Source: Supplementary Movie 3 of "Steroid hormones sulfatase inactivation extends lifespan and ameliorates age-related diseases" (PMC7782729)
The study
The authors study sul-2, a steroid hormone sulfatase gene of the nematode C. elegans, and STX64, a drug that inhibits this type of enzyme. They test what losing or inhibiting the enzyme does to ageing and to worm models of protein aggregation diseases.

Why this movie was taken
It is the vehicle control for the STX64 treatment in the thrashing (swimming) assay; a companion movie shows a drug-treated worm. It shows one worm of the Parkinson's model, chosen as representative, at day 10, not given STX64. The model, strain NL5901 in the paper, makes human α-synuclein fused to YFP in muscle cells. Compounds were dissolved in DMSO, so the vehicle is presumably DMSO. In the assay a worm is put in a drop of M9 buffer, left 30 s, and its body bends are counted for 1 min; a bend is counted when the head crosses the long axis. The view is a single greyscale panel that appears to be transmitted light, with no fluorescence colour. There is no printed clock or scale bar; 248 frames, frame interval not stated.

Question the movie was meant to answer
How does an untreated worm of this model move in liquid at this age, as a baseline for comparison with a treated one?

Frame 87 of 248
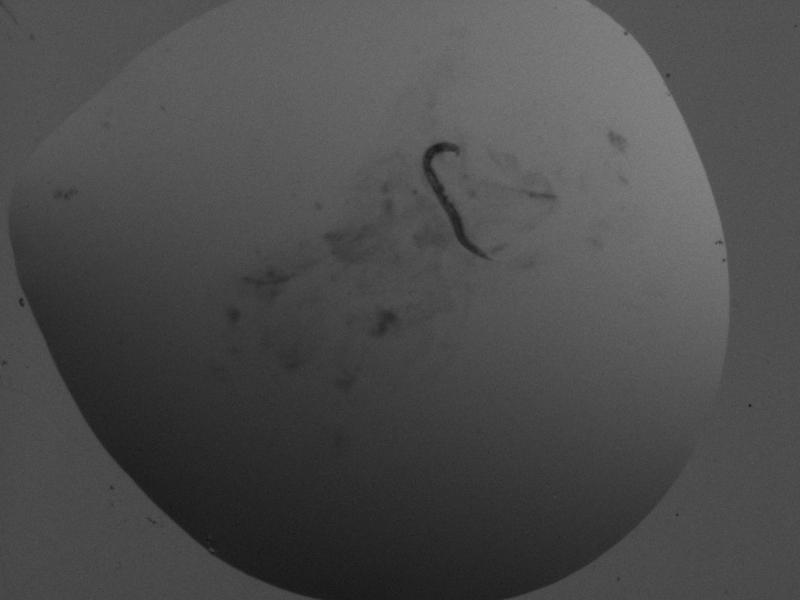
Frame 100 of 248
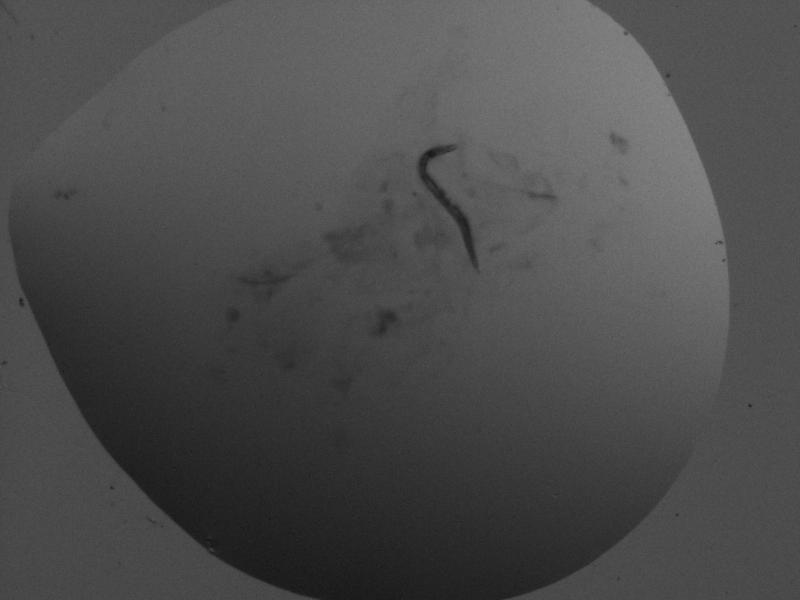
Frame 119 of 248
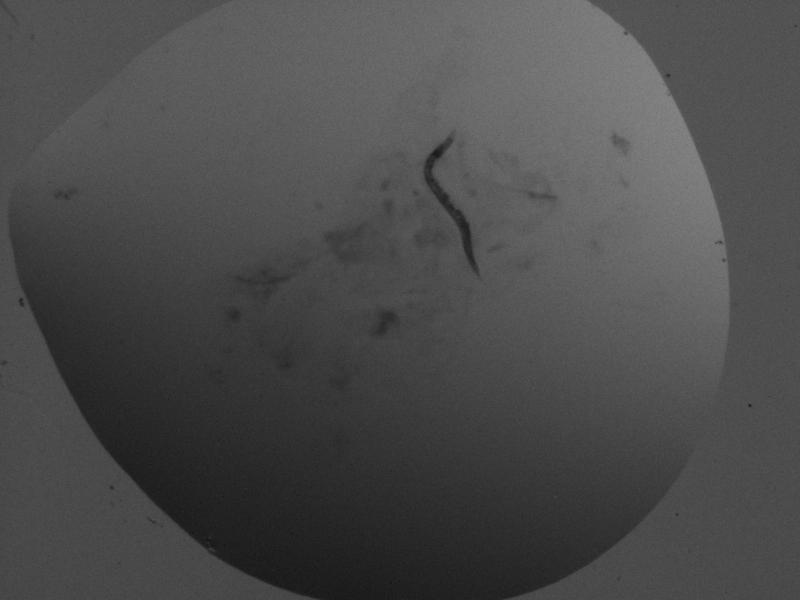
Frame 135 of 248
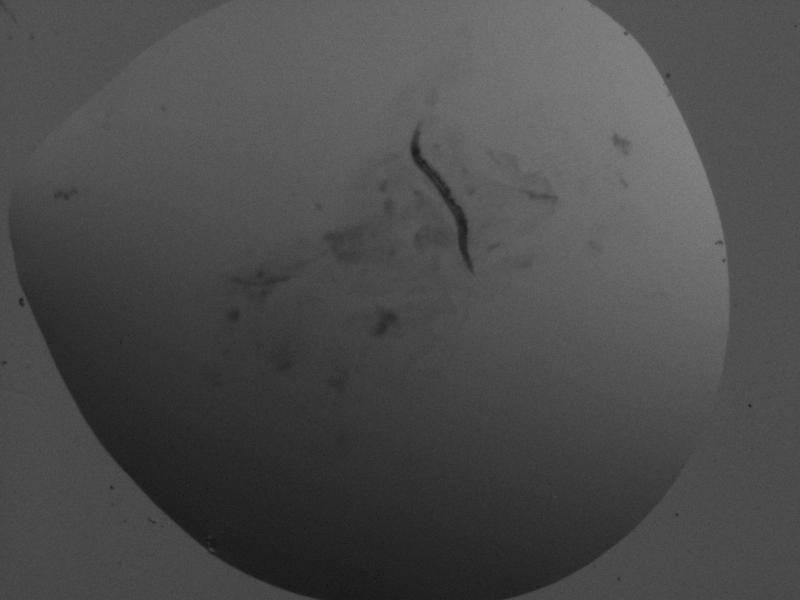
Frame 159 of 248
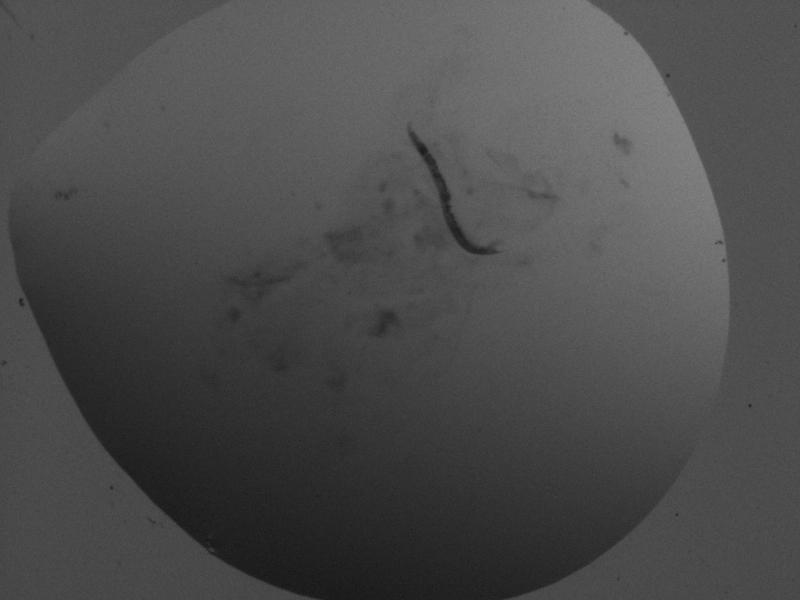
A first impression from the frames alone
Head openings recur about every 13–23 frames, even inside long held hooks, suggesting a head oscillator that never stopped. Seen, using the notes' frame-by-frame readings as well as the sheets: the head opens or loosens near frames 85, 102, 119, 142 and 159, then near 200–204, 216–219 and 232. It re-curls in between (for example 92, 113, 128, 149, 226). Earlier outward swings near 20 and 40 have similar spacing. Some openings are large; others (85, 202, 218) are small twitches on a held hook. Inference: the apparent pauses may be a running rhythm riding on a sustained one-sided bias, so the fault lies in offset or gain rather than in rhythm generation. The sequence is irregular: there is a gap around 163–200, and the last openings (239, 248) come faster. My choice of events is also post hoc.

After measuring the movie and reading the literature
Head keeps moving in hook; rhythm not shown
In one untreated Parkinson's-model worm the head loosens and re-curls about a dozen times, always on one side and sometimes within a held hook, but the timing is too irregular and the clip too short to tell a running rhythm from irregular movements.

What could not be shown comes first. The claim of a head oscillator that never stopped needs regular timing, recurrence throughout the holds, and more worms. Timing is not regular above chance, one 46-frame stretch has no reliable opening, and there is only one vehicle worm.

What is seen is simpler. The worm lies almost in place with its front end curled to one side. A threshold search of the traced midline found 12 head openings, and all 8 of the first reader's main times match one within two frames. The larger openings are obvious in raw frames. The small ones inside the hook needed care, because lost tip pixels inflate the angle and a tail-anchored angle that omits the front tenth mostly misses them. A midline-free pixel test supports 3 of 4: 85, 203 and 218 change 110 to 225 pixels, no-event windows 0 to 71, but 189 only 8. So the head does move within holds, mostly near its front. It stays on one side: 200 frames beyond 20 degrees on that side and none on the other, against 131 and 84 in the STX64 worm.

The intervals run from 12 to 32 frames (CV 0.35), what random events with a short dead time would give (p about 0.48). Stricter thresholds raise the CV to 0.44-0.52. Yet this is weak evidence against a clock: simulated clocks that skip beats were recognised only 6.5 to 11% of the time, and the full STX64 clip also failed (CV 0.35, p=0.14), passing only in its first 120 frames (p=0.009). Autocorrelation has a bump at 16-18 frames which depends on the detrending window, and spectral tests missed even the visible STX64 rhythm. The STX64 worm's later one-sided coil does fluctuate at about 14 frames, which keeps the idea of rhythm on a bias alive, in one treated worm.

The likeliest reading is irregular, one-sided head bending or casting with pauses. Head casts that stay in the front of the worm and increase when the body wave slows are known in crawling animals (PMC7014571); swim asymmetry grows with age (PMC4102393). Cause was not tested: neural drive, muscle stiffness and age are all open. Drift is an unlikely cause of the sudden openings, as nearby debris did not jump with them.

The source paper reports bends per minute only in the parts I could read. Strict side changes give 0-4 for this worm and 24-28 for the STX64 worm, but one worm each cannot show a scoring bias.

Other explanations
(1) Continuing head oscillator on a one-sided bias, the reader's idea: about 30%. For: gaps of 30 and 32 frames near twice the usual spacing; ACF 0.42-0.46 at lag 16-18 in 31- and 41-frame detrended data, p=0.011-0.045 v AR(1); ROI component in 181-228 peaks at 14 frames, 0.49; STX64 biased coil peaks at 14 frames (ACF p=0.003-0.038). Against: p=0.085-0.21 v smoothed AR(1), no ACF bump with a 61-frame window, spectral p=0.07-0.94, hold-only ACF p=0.90 (49-96) and 0.096 (181-228), lattice p=0.36; no opening between 157 and 203 once 189 is dropped, a 46-frame gap that speaks against 'never stopped'. (2) Detrending and choice of events create the apparent period: about 10%; dependence of the ACF on window length shows it contributes. (3) Mechanical stick-and-slip or flow: about 3%. Some openings are one-frame steps (200-201, 214-215, 228-229), but a nearby debris blob stepped only 0.25, 0.75 and 0.11 px then, within its 95th percentile of 0.80, although it drifted about 14 px over the clip. Sticking to the floor was not testable. (4) Segmentation or noise for everything: about 2%; true for 189 and part of the 219 amplitude.

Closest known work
Nearest: PMC7014571 (passages opened): SMD-driven ~1 Hz head casts nested in ~0.5 Hz body undulation, more frequent when the body wave slows. Same: head bends that need not travel down the body. Differs: crawling, no alpha-synuclein or ageing, calcium data. Left as new: only a single-worm description of one-sided head openings in a held hook in an aged alpha-synuclein worm in liquid. PMC4102393 (opened): swim asymmetry and curling rise and wave initiation falls with age. PMC5780042 (opened): head and tail can undulate at different frequencies when the neck is inhibited. PMC6736843 (opened): RIS activation freezes posture and inhibits head movement, so it fits poorly here. PMC7884385 (opened): curling in a bcat-1 Parkinson's model; coiled posture, not head rhythm. PMC8560089 and PMC2834598: search abstracts only, not opened.

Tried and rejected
Phase-randomised surrogates, as proposed: not used, since they preserve spectrum and autocorrelation and so cannot test for a peak. Spectral and ACF tests v AR(1): window dependent, and they failed to detect the visible early STX64 rhythm (p 0.48-0.99), so their negatives count little. Lattice scan also fails on early STX64 (p=0.18). PCA of pixels does not find the STX64 10-frame rhythm and gives only 0.12-0.21 for the whole vehicle clip. Tail-anchored angle: disagrees between tracings near 52-77 and is noisy in the hook. First debris registration failed, replaced by centroid. Frame rate unknown, so no Hz. Not possible here: more vehicle worms, longer clips, imaging of SMD/RMD.

